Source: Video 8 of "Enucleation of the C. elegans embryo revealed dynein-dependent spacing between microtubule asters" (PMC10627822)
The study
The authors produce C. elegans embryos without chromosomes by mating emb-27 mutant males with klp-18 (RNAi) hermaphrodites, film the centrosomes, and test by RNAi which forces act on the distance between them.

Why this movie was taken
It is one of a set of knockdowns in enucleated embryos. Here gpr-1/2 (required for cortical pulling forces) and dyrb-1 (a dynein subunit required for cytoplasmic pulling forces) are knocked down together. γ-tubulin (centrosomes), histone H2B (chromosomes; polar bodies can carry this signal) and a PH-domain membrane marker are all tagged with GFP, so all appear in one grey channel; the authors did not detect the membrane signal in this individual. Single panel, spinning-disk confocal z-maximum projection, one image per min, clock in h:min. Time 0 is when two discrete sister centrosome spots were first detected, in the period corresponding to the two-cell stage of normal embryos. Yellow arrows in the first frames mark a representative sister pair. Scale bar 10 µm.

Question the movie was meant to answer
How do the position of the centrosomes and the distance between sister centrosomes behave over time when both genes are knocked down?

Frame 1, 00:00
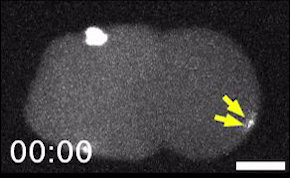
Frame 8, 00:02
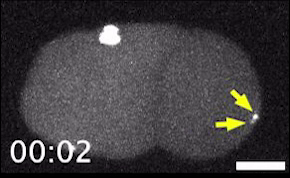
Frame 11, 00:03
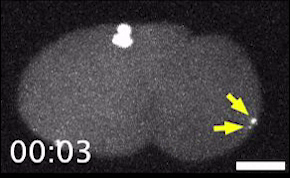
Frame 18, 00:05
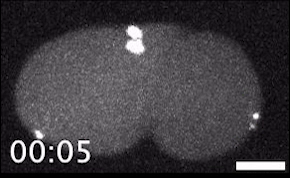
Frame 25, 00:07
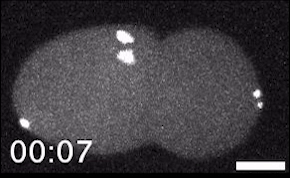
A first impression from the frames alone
Surface circulation reverses repeatedly, like a slow rotational oscillation of about cell-cycle length. Seen: the polar bodies travel along one long side toward mid-embryo (about 00:00-00:05), turn back and run to the end (about 00:06-00:17), then race back past the middle (00:18-00:26). One of them reverses again from about 00:27. The second pair mostly follows the matching sense around its half: one way until about 00:07, the opposite way until about 00:16, then reversed again. The nearer pair joins at 00:20-00:26 and reverses after 00:27. The notes treat these as separate reversals, but together they give nearly two cycles, each taking roughly 18-20 min. Known: normal early embryos show chiral cortical flows during division, but not, as far as I know, a sustained back-and-forth turn. Inference: a cell-cycle-timed switch in cortical tension or chirality, or an elastic recoil against the shell, may drive a reversing flow that carries centrosomes.

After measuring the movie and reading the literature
Polar bodies slide back and forth with furrowing
In one worm embryo without chromosomes, whose division furrow forms, disappears and forms again, the polar bodies slide toward the middle and back roughly in step with the furrow, while the two halves of the embryo do not turn together as one rotating body.

What could not be tested comes first: there is no myosin image, depth or perturbation for this embryo, and enucleated embryos lacking NMY-2 could not be made by the authors. The cause below is inferred.

The embryo has no chromosomes and tries to divide without succeeding. A furrow is present for the first 8 min, absent at 11-18 min, back at 19 min and fading after 29 min. The polar bodies move toward mid-embryo until 5 min, return to the anterior end by 16-17 min, sweep about 105 degrees until 29 min, then turn again. This is not stage drift, since the outline stays put. The turns are 12 min apart: about 1.3 cycles of 24 min, not nearly two of 18-20.

A rotation of the whole embryo is not supported. The left centrosome pair goes forward, back and forward, loosely with the polar bodies (step correlation 0.46). The right pair turns the opposite way at first, is still while the polar bodies return, and joins at about 20-26 min (0.17). So 1 of 2 pairs shares the phase, and no chirality switch is required.

The swing is related to the furrow, but not simply. Polar-body steps are posteriorward in 15 of 18 with a deep notch and anteriorward in 11 of 13 with a shallow one, and 2 of 3 turns lie within about 2 min of furrow onset or loss. Against this, the first turn falls at the deepest notch, one polar body turns at 27 min with the furrow still deep, and velocity correlates best with the notch 2 min later (0.78). The motion leads the visible furrow. A contractile flow that precedes and builds the furrow fits better than dragging by the furrow itself.

No other movie repeats the full sequence (0 of 5). V6 shows one turn at furrow onset. V2 shows one go-and-return past a still shell mark, but its second return happens while furrows are deep. In V4 the polar body does not follow the furrow at all. V7 and V9 could not be scored. The claim is therefore for this one embryo.

The source attributes late centrosome movement to myosin-dependent, cytokinesis-coupled flow and shows this embryo in Fig 3A without comment. Several of its figures were not opened. Ring-driven rotation of cells in the shell is published (PMC11194556), as is rotational flow in dividing embryos (PMC6803361). What is left is the reversal between failed divisions: a modest new case of a known kind. 3D tracking with labelled NMY-2 would test it.

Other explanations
(1) Whole-embryo rotational oscillation: AGAINST - right pair opposite at 0-7 min and flat during the 54-deg return, step correlations 0.17 and -0.20. FOR - all three turn clockwise at about 20-26 min, and polar bodies and left pair agree loosely. 3D rotation is untested. ~8%. (2) Chirality switch: handedness is not measurable here (viewing side unknown); both furrow episodes drive the left half in the same sense, so none is required. ~4%. (3) Cell-cycle cortical contraction acting upstream of both motion and furrow, with an active anterior-directed return: FOR - motion leads the notch and turns before furrow loss. AGAINST - no myosin data either way. ~18%. (4) Polar bodies drifting in perivitelline fluid or otherwise loosely attached: FOR - they bulge outside the outline at 13-18 min, and their swing differs from the left pair's. AGAINST - the left pair, inside the embryo, also reverses. ~8%. (5) Drift or frame artefact: excluded in the main movie by the fixed outline. ~2%.

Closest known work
Nearest opened: PMC11194556 (passages): the cytokinetic ring rotates the whole AB cell, and P1 with it, inside the shell, NMY-2-dependent. Same: division-timed turning of the cell in its shell. Differs: a single aligning turn in nucleated two-cell embryos, in the DV-LR plane. What is left as new is only the return and second swing between failed divisions, seen in one embryo. PMC6803361 (opened, passages): rotational flow at cytokinesis in compressed embryos, opposite senses on the two sides in rga-3 RNAi; no repeated reversal in the passages read. PMC10627822 (source, opened): furrow-time flow carrying centrosomes; no polar-body reversal in the passages read. PMC7394549 (opened, keyword search returned references only; abstract used): chiral counter-rotating flows in the AB lineage. Abstract only: PMC6063732 (cortical flow during constriction), PMC4269833 (chiral torque), PMC12916326 (unilateral furrow and cytoplasmic stiffening). Searches: checks.

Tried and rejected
Global rotation with a common phase: rejected in the projection by the right pair. Period 18-20 min and nearly two cycles: rejected; turns at 5, 17, 29 min. Furrow depth as a linear driver: zero-lag r 0.39, 0.50 with the automatic track, 0.53 against change of notch; the best lag has motion first. Automatic x-velocity/notch correlations in other movies: V4 -0.15, V6 0.44, V7 0.53, V9 -0.30, V2 -0.19: 3 of 5 are negative and go against a general rule, although identity swaps (V7, V9) and outlines that miss internal membranes make them weak. Unfiltered local-maximum detector: noise, not used.

